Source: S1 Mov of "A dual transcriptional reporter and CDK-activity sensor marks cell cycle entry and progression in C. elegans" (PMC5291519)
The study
The authors adapt a live CDK-activity sensor, first made for human cells, to C. elegans and test what it reports in living larvae. The sensor is a fragment of human DNA helicase B fused to eGFP (DHB-eGFP), designed to be nuclear when unphosphorylated and to move to the cytoplasm when CDKs phosphorylate it. Here it is driven by the mcm-4 promoter, a promoter active in proliferating cells.

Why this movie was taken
It follows epidermal seam cells in living, immobilised larvae staged at 24 hours after hatching (third larval stage, L3), when these cells are expected to divide asymmetrically into daughters with different fates. Green should be DHB-eGFP; red should be the seam markers Pwrt-2::H2B::mCherry (DNA) and Pwrt-2::PH::mCherry (membrane), though the caption does not name the colours. Spinning disk confocal; one panel with two animals, anterior to the left; the caption refers to the top one. The methods give one z-stack (3 planes, 0.5 µm apart) every 2 min for L3 larvae. No clock or scale bar is printed.

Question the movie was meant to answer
Where is the sensor in seam cells over time, and does its localization differ between cells?

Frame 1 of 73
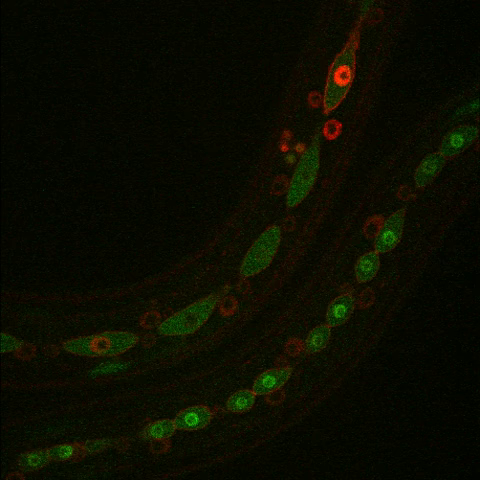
The seam is a row of stem-like epidermal cells along each flank, embedded in the hypodermal syncytium hyp7. At each larval stage they divide along the body axis. In other work, the posterior daughter usually keeps seam fate and pauses, while the anterior one replicates its DNA again and fuses with hyp7 (PMC7613258). DHB-eGFP should reveal these cell-cycle states: CDK phosphorylation drives it out of the nucleus, and without CDK activity it accumulates there. The test is whether sister cells separate by this readout.

The two animals are at different stages. In the upper one, seam cells are still single, long and spindle-shaped. In most, the sensor fills the cytoplasm and is depleted from the interphase nucleus, so CDK activity is probably substantial, as in S or G2 before division. A mid-row cell already lacks that dark nucleus and holds sensor evenly throughout, so it may be furthest along, with its nuclear envelope opening. The lower animal's shorter cells sit mostly in touching pairs, probably sisters from a recent division. Their nuclei concentrate the sensor around a dark nucleolus, indicating low CDK activity. In several pairs the posterior cell is larger with a sharper nuclear signal, a possible early asymmetry. Neighbouring H2B-positive nuclei without sensor probably belong to hyp7, where the mcm-4 promoter appears inactive.

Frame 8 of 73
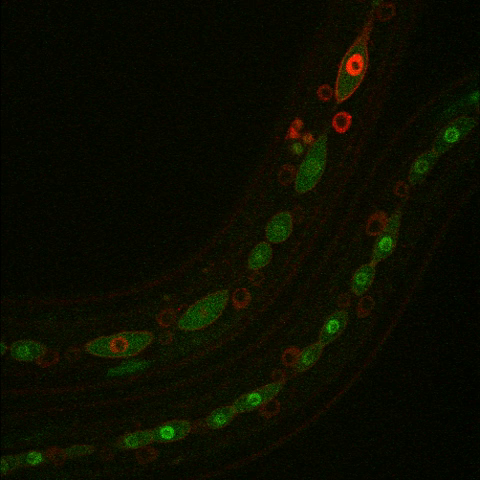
The upper animal's seam has begun its division round, which supports the earlier reading that its sensor-excluding cells were close to mitosis. One mid-row cell lines its chromosomes up across the body axis at frame 3, has separated them by frame 4, pinches across its middle by frame 6 and is two rounded daughters by frames 7–8. Anaphase and cleavage therefore take only about 6 min at the stated interval. The cut gives an anterior daughter about a fifth smaller in section than the posterior one. DHB-eGFP is still mostly diffuse in both; probably their nuclei have only just re-formed and CDK targets are still being dephosphorylated, so sister fates cannot yet be read.

Timing is not synchronous. At the anterior edge, a rounded cell beside a sliver of another already shows faint nuclear sensor and is probably a slightly older daughter. The cell just anterior to the new pair follows, with its faint H2B gathered into a bar by frame 7, as in metaphase. The strongly H2B-labelled cells keep interphase nuclei.

In the lower animal, sensor stays nuclear in both sisters but is more concentrated in most posterior cells. CDK activity is probably low in those and intermediate in their anterior sisters.

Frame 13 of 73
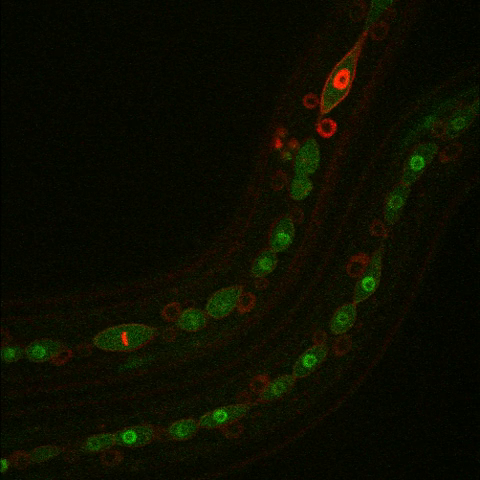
The upper seam is now passing through mitosis cell by cell, and its daughters load DHB-eGFP into their nuclei soon after dividing. The cell just anterior to the first pair, annotated by the authors as in anaphase at frame 9, furrows at frame 10 and is two cells by frame 11. The cell posterior to that pair aligns its chromosomes by frame 10, separates them at frame 11 and is deeply cleaved by frame 13. In both, the anterior product looks smaller, as it does in the first pair.

Both sisters of that first pair now concentrate sensor in the nucleus, visibly from about frames 10–11, roughly 12 min after their anaphase. Cyclin destruction at mitotic exit probably lowers CDK activity, letting phosphatases reset the sensor and nuclear import resume. Neither sister clearly differs yet.

Further anterior, a strongly H2B-labelled cell condenses its chromosomes at frame 12 and aligns them across the body axis by frame 13, setting up another anterior–posterior division. The lower animal's sisters keep nuclear sensor.

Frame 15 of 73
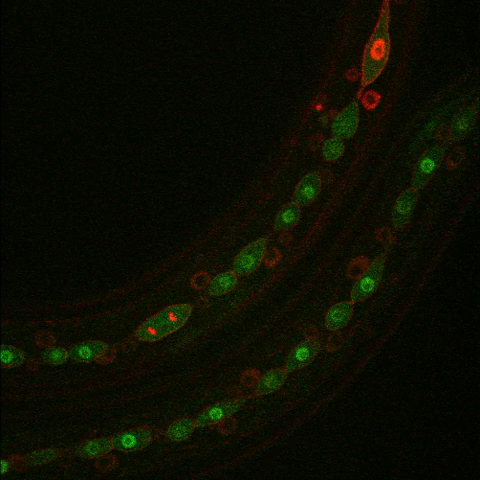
The upper seam now shows two ends of mitotic exit at once: chromosomes separating in one cell and CDK activity falling in slightly older daughters. The strongly H2B-labelled cell still holds its chromosomes together at frame 14, in a broader mass, and has pulled them into two sets by frame 15, one toward each end of the cell. This suggests that APC/C has triggered cohesin cleavage and cyclin destruction. DHB-eGFP fills this cell, but the nuclear envelope has presumably opened, so its diffuse spread cannot report CDK level. No furrow shows yet.

The pair just posterior, separate since frame 11, begins to concentrate sensor in both nuclei at frames 14–15. The next pair gained nuclear sensor earlier and keeps it, while the latest pair, now fully cleaved, remains diffuse. Nuclear loading thus follows the order of division, within several minutes, supporting a reset at mitotic exit shared by both sisters rather than a fate difference. The lower animal shows no clear change.

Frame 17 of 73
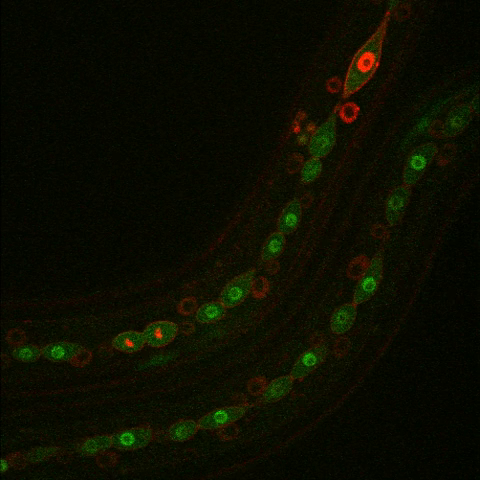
The strongly H2B-labelled cell has gone from separating its chromosomes to completing its cleavage. A furrow pinches between the two chromosome sets at frame 16, and two rounded daughters meet at a narrow junction by frame 17, about 4 min after anaphase at the stated 2-min interval. The anterior daughter is again the smaller. Their chromatin is still compact and DHB-eGFP still fills both cells, as expected if nuclei have not yet re-formed enough to import it. Whether abscission is complete cannot be seen.

The pair just posterior now shows distinct nuclear rings of sensor in both sisters, and the last-cleaved pair further back begins faint nuclear enrichment, clearer in its posterior cell. That difference could be focal depth, since the earlier pairs loaded both nuclei. The low-CDK reset therefore continues to follow division order.

The brightly H2B-labelled spindle-shaped cell behind them remains undivided, with sensor excluded from its nucleus, so CDK probably stays active there. The lower animal is unchanged.

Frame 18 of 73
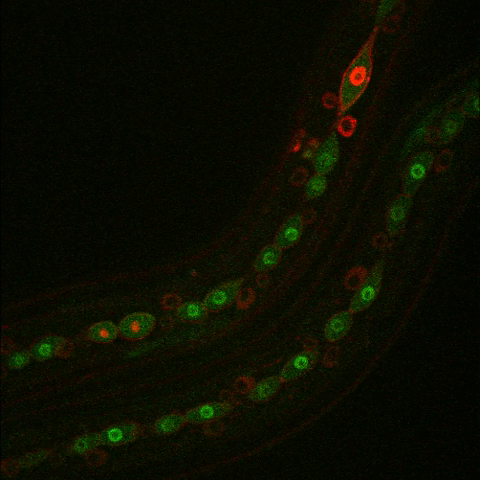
The upper seam's daughters continue their return to a low-CDK state, with little else changing in this single interval. In the most recently cleaved posterior pair, the anterior sister now also shows faint central DHB-eGFP enrichment. This weakens the apparent difference from its posterior sister at frame 17 and fits both nuclei re-forming and starting to import dephosphorylated sensor. The signal is still weak, so focal depth could contribute.

In the strongly H2B-labelled daughters, the chromatin draws into a small rounded mass near each cell's centre, as expected in late telophase. It has not yet spread into an interphase nucleus, and the sensor remains mostly cytoplasmic, though bright H2B could hide a weak nuclear signal. The pair just posterior keeps clear nuclear rings in both sisters.

The posterior spindle-shaped cell still excludes sensor from its interphase nucleus, so it has not entered mitosis. The lower animal shows no clear change: its posterior sisters retain the stronger nuclear signal.

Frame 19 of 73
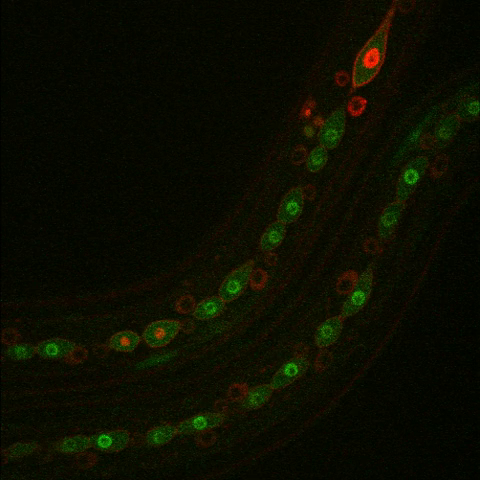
The upper seam keeps moving through mitotic exit, with only a small advance over this interval. In the posterior pair that cleaved around frame 13, both sisters again show a faint central concentration of DHB-eGFP, now hinting at a ring in the posterior sister. Its persistence favours true nuclear re-import over a focus effect, and the dark centre may be a re-forming nucleolus.

The strongly H2B-labelled daughters remain behind them. Their chromatin is still a small mass without a clear interphase ring, and the sensor stays largely cytoplasmic, so these nuclei probably have not resumed much import.

The pair just posterior to them keeps nuclear sensor in both sisters. Its rings look somewhat softer, but the animal shifted between frames, so focus is a likelier cause than rising CDK activity. The undivided spindle-shaped cell still excludes sensor from its nucleus. In the lower animal, posterior sisters keep the stronger nuclear signal, whereas no consistent sister difference has yet appeared in the newly divided upper pairs.

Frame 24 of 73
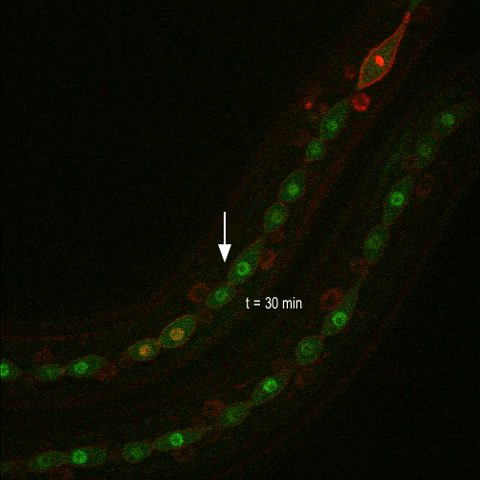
The brightly H2B-labelled spindle-shaped cell toward the posterior of the upper seam has now entered mitosis, as its sensor-excluding, high-CDK state suggested. Its nucleus still showed a dark nucleolus at frame 19. The nucleolus is no longer distinct at frame 20, the chromatin turns clumpy over frames 20–22 as chromosomes condense, and it gathers by frame 24 into a compact bar across the body axis, resembling a metaphase plate. This cell is still long and tapered, so mitotic rounding is limited.

The strongly H2B-labelled daughters are re-forming interphase nuclei: their chromatin loosens and DHB-eGFP now overlaps it in both sisters, so they too have reached low CDK.

The arrowed pair, labelled 30 min, was in anaphase at frame 9, which confirms the 2-min interval. Both its sisters still hold nuclear sensor. Here and in the next pair posterior, the posterior nucleus looks somewhat brighter or sharper, perhaps the first sister difference, though focus could contribute. The lower animal keeps its stronger posterior nuclear signal.

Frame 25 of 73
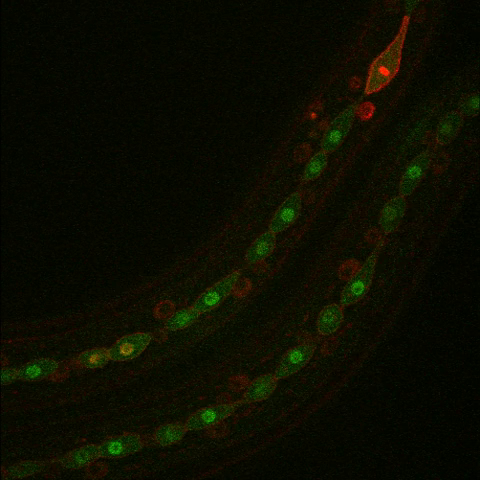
The posterior spindle-shaped cell is now in metaphase: its chromosomes form a tighter, straighter bar across the body axis, with no separation yet. This firms up the plate reading, and the orientation sets up another anterior–posterior division, probably while the spindle checkpoint still restrains APC/C.

Among the upper daughters, the sister difference suspected at frame 24 persists. In the formerly arrowed pair and the next pair posterior, the posterior nucleus keeps concentrated DHB-eGFP, while the anterior nucleus is fainter and less sharply bounded. CDK activity may be starting to rise again in the anterior sisters, but the animal shifted, so focus could contribute. The posterior strongly H2B-labelled daughter now shows a chromatin ring around a dark centre, probably a nucleolus in a re-forming interphase nucleus.

In the lower animal, anterior nuclei hold sensor at less than about twice their cytoplasm, against three to four times in their posterior sisters, which fits intermediate CDK activity in the anterior cells.

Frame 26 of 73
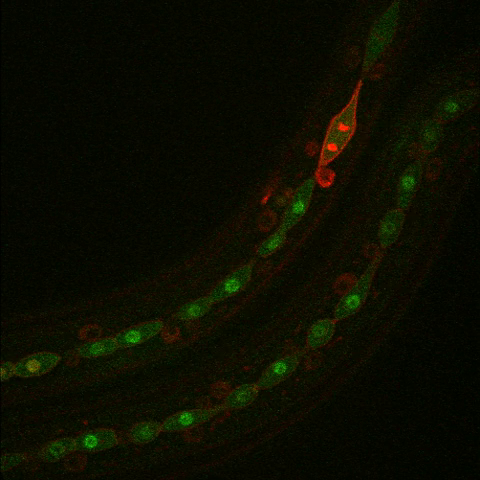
The posterior spindle-shaped cell has crossed from metaphase into anaphase within one interval, so its spindle checkpoint has been satisfied and APC/C has probably triggered cohesin cleavage and cyclin destruction. Its single chromosome bar is now two compact sets along the body axis, with no furrow yet. Both sets lie nearer the cell's anterior end, leaving the long tapered part behind them, which would favour a smaller anterior daughter, as in the earlier pairs. DHB-eGFP remains diffuse, as expected with the nuclear envelope probably open.

The animal's shift brings a further spindle-shaped seam cell behind it into view. It is undivided and shows no nuclear sensor enrichment, so it probably still has substantial CDK activity.

The upper sister difference persists despite this shift, with sharper nuclear sensor in posterior sisters of three pairs. That strengthens a real divergence, probably CDK activity rising in anterior sisters. The lower animal keeps its pattern.

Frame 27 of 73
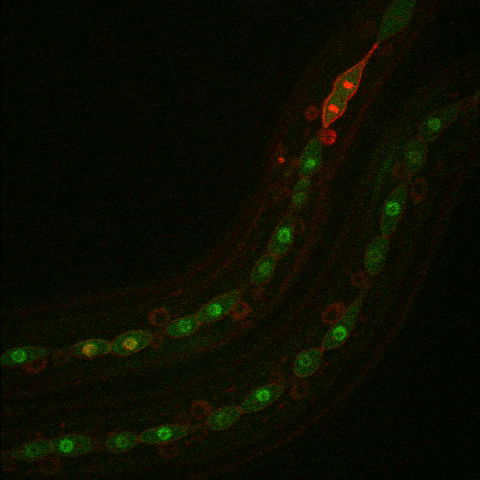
The posterior spindle-shaped cell has moved from anaphase into cytokinesis. The PH membrane marker now bends inward on both flanks between the two chromosome sets, which have moved slightly further apart. The central spindle has probably activated RhoA and an actomyosin ring there. This is one interval after anaphase was first seen, as in the earlier strongly H2B-labelled cell. The furrow leaves the long tapered process with the posterior half, supporting a smaller anterior daughter. Chromatin is still compact and DHB-eGFP diffuse, so nuclear import has probably not resumed. The cell behind it remains undivided, without nuclear sensor enrichment.

Both older strongly H2B-labelled daughters hold sensor over their chromatin, consistent with low CDK. Posterior sisters in the next two pairs still show the stronger nuclear signal, but their anterior sisters retain some, so any CDK rise there is partial. The anterior cell beside the dividing one looks small and patchy, probably because the animal bent and shifted focus. The lower animal keeps its pattern.

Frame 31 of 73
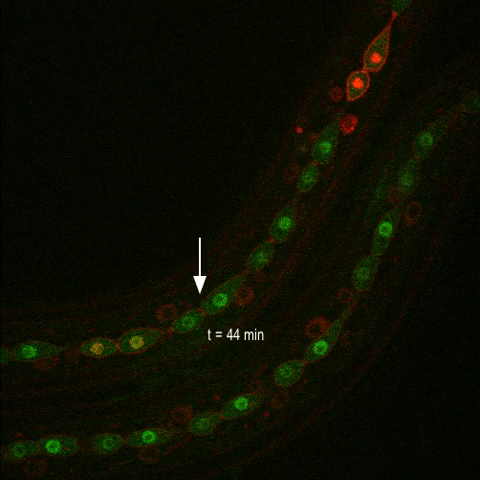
The posterior spindle-shaped cell has completed its cleavage, and its daughters are moving from telophase toward interphase. The furrow closes to a narrow waist at frames 28–29, a few minutes after anaphase. Their chromatin then changes from compact bars to larger, rounder masses by frames 30–31, probably as chromosomes loosen and envelopes re-form. DHB-eGFP still fills both cells without clear nuclear loading, though bright H2B could mask a weak signal. As expected, the anterior daughter is smaller and the posterior one keeps the tapered process reaching the next seam cell.

The arrowed pair, now 44 min past anaphase, keeps its sister difference: the posterior nucleus holds a bright ring of sensor, while the anterior one is fainter and closer to its cytoplasm. This has outlasted several shifts of the animal, favouring partial CDK reactivation in the anterior sister over focus, and it resembles the lower animal's pattern. The small patchy cell of frame 27 regains a normal outline at frame 28, confirming a focus effect.

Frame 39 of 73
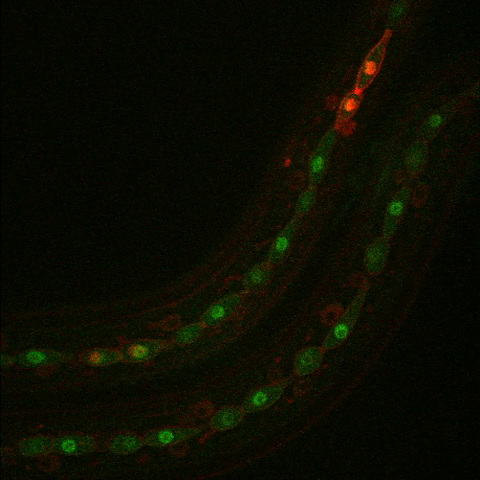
The two sister fates are moving further apart, as anterior cells lose their nuclear DHB-eGFP while posterior cells keep it. About 60 min after anaphase, the formerly arrowed pair's anterior nucleus holds only about 1.5 times its cytoplasm, against nearly three times in its posterior sister. The next two pairs posterior show the same pattern, although their anterior nuclei keep some sensor. This persists through repeated bending of the animal, so CDK is probably re-phosphorylating the sensor in anterior cells as they head toward S phase, while posterior cells hold low CDK. In the older strongly H2B-labelled pair, the anterior nucleus has lost sensor relative to H2B since about frame 34, some 38 min after its anaphase, so the same divergence is starting there.

The latest-born posterior pair lags behind. Sensor increasingly overlaps chromatin in both daughters from about frames 33–34, roughly 15 min after anaphase, and the two nuclei then match, consistent with the shared low-CDK reset. The seam cell behind this pair is short at frame 32 and meets another cell at its rear, so it has probably divided since frame 27, mostly out of view.

In the lower animal the sister difference is unchanged: anterior nuclei stay at an intermediate level below their posterior sisters.

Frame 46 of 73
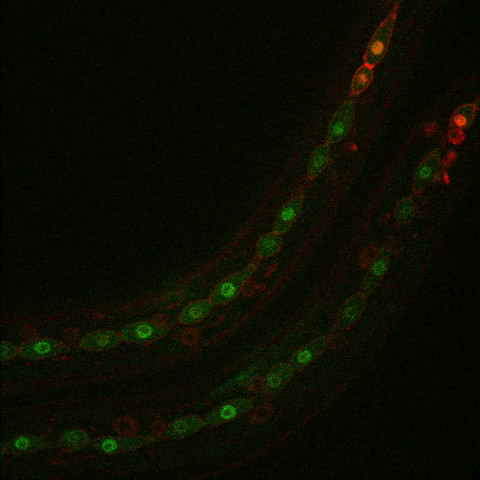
The seam holds its two-state pattern up to frame 44: posterior sisters keep DHB-eGFP concentrated around a dark nucleolus, so CDK probably stays low, while most anterior nuclei keep a weaker excess over their cytoplasm. No anterior nucleus is depleted as it was before division, so CDK activity there looks partial.

The latest-born posterior pair has reached the shared low-CDK state. Through frame 44, about 36 min after anaphase, both nuclei hold sensor at roughly two and a half times their cytoplasm, so these sisters have not clearly diverged.

Between frames 44 and 45 the view of the upper animal changes abruptly. The older strongly H2B-labelled pair is replaced by a pair without strong H2B, the neighbouring hypodermal nuclei change positions, and the anterior nucleus of the brightest pair drops to about 60% of its H2B signal. Stable histone cannot vanish in 2 min. The animal probably rolled or slid, perhaps showing the other seam row, so cells seen from frame 45 cannot be matched safely to those whose divisions were watched. In the new view the brightest pair has more nuclear sensor in its posterior cell, and the other pairs repeat that bias. The lower animal keeps its pattern.

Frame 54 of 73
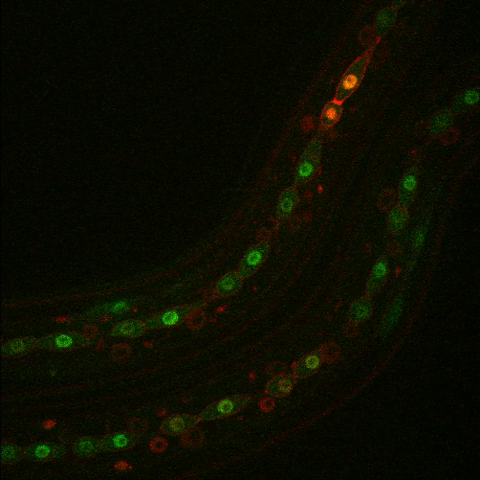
Every pair now in view in the upper seam shows the sister difference. Posterior nuclei carry DHB-eGFP at about three to four times their cytoplasm around a dark nucleolus, while anterior nuclei hold about one and a half to two and a half times. CDK reactivation in anterior cells therefore looks partial. The brightest H2B-labelled pair, at the posterior of the row, shows the same bias, with less sensor relative to H2B in its anterior nucleus throughout the interval. Since the view changed at frame 45, this may not be the pair seen dividing at frame 26, so its age is unknown and it cannot time the split. Behind it, a short cell with modest nuclear sensor comes into view, probably an anterior daughter.

In the lower animal, a sensor-positive patch beside the seam passes to the opposite flank of the row between frames 52 and 53, just as strongly H2B-labelled pairs appear. This animal has therefore probably rolled, showing different seam cells. The new pairs repeat the anterior–posterior sensor bias, so the pattern is not confined to one stretch of seam.

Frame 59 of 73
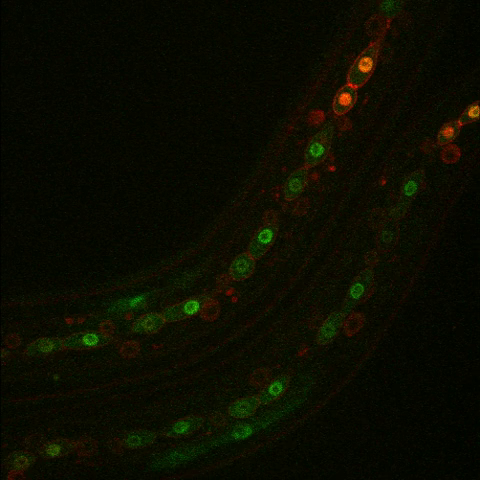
The upper seam keeps its sister split rather than moving to a new state: posterior daughters hold DHB-eGFP around a dark nucleolus, so CDK probably stays low, while anterior nuclei remain fainter without becoming depleted. In the brightest H2B-labelled pair, the anterior nucleus still carries less sensor relative to H2B than its sister. PH marker still encloses both cells and is strong where they touch, so this anterior daughter has not fused with hyp7; the CDK difference precedes any loss of its identity as a separate cell. At frame 56 the next pair behind comes into view and repeats the bias, with a weak anterior and a bright posterior nucleus.

The lower animal slides abruptly at frame 59, bringing in a strongly H2B-labelled pair with the same anterior–posterior sensor bias. Sisters match in H2B level while pairs differ, suggesting inherited mosaic transgene expression. Just anterior to that pair, one posterior daughter keeps a bright nucleus, but its partner is reduced to a faint nucleus with little visible cell body. Its sensor may already be escaping into hyp7.

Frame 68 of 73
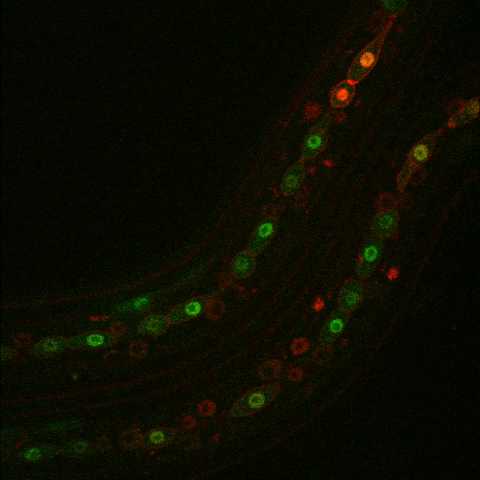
The lower animal's anterior daughters now lose their sensor one after another, as expected if they fuse with hyp7. The faint anterior nucleus seen at frame 59 is gone at frame 60, while its posterior sister stays bright. The clearest case falls between frames 65 and 66: an anterior nucleus keeps about 90% of its H2B but drops to about a third of its DHB-eGFP, and its PH outline disappears. Its posterior sister and the neighbouring hypodermal nucleus barely change, so focus cannot explain it. A sudden loss within 2 min fits dilution of the sensor into the syncytium better than CDK export, which would leave a filled cell. Another anterior daughter is a faint nucleus without a cell body at frame 66 and missing at frame 67. The opening of the membrane itself is not resolved, so fusion is inferred.

The upper animal shows no new division or fusion. Its posterior nuclei keep DHB-eGFP around a dark nucleolus, while anterior nuclei hold about half that enrichment, and PH marker still encloses the brightest pair's anterior cell.

At frame 68 the lower animal's view changes again. Spindle-shaped cells with nuclear sensor now stand without a sister, while sensor-free H2B-positive nuclei lie nearby; sisters among the touching cells cannot be assigned safely.

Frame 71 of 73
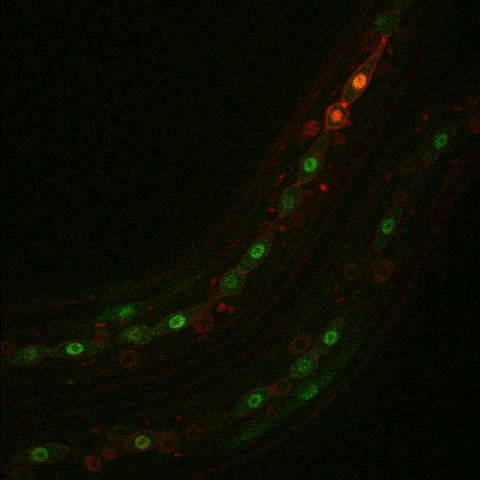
The lower animal's seam is now reduced largely to single posterior daughters, as expected after their anterior sisters join hyp7. A very strongly mCherry-labelled cell passes through at frame 69, and at frame 70 a row like that of frame 64 returns, with the same order of cells and the sensor-positive patch beside it. Several anterior daughters present then are missing, while their posterior sisters remain as spindle-shaped cells with nuclear sensor. One gap holds two H2B-positive nuclei just anterior to a lone cell, both at the low sensor level of hypodermal nuclei. Probably one is the former anterior sister, now inside hyp7. One touching pair keeps its anterior cell and the posterior bias, so the losses are not simultaneous.

The upper seam holds its split state over these 6 min. Posterior daughters keep DHB-eGFP in the nucleus and probably stay at low CDK, while anterior nuclei hold a weaker excess. In the brightest H2B-labelled pair, PH marker still outlines the anterior cell. CDK reactivation there looks partial and fusion with hyp7 has not visibly begun.

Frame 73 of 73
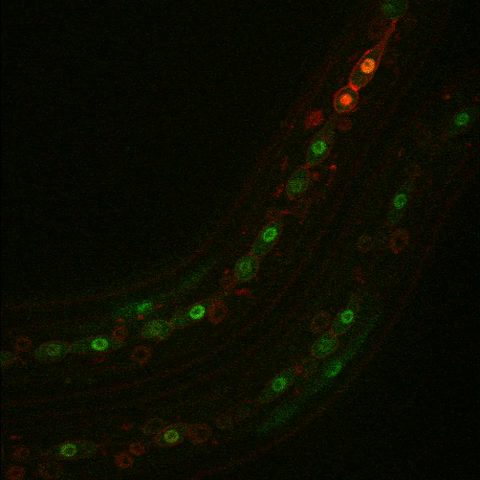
The upper seam ends the movie in its split state, with no division, fusion or sensor switch over these last 4 min. Posterior daughters still concentrate DHB-eGFP around a dark nucleolus, as expected if CDK stays low during a pause. Anterior nuclei hold a weaker excess over cytoplasm, some as a faint ring. In the brightest H2B-labelled pair, the anterior nucleus still carries less sensor relative to H2B, and PH marker still encloses that cell.

Over the movie, upper sisters first load sensor together after mitosis, then anterior ones lose much of it, before any visible fusion. That fits CDK reactivation toward S phase in anterior cells, although replication itself was not measured. The divisions and the late state cannot be joined cell by cell, because the view changed at frame 45.

The lower animal's lone spindle-shaped cells keep nuclear sensor, with sensor-free H2B-positive nuclei beside some, and one touching pair keeps the posterior bias. After the abrupt sensor losses seen earlier, this is best read as posterior daughters left behind when their sisters fused with hyp7.

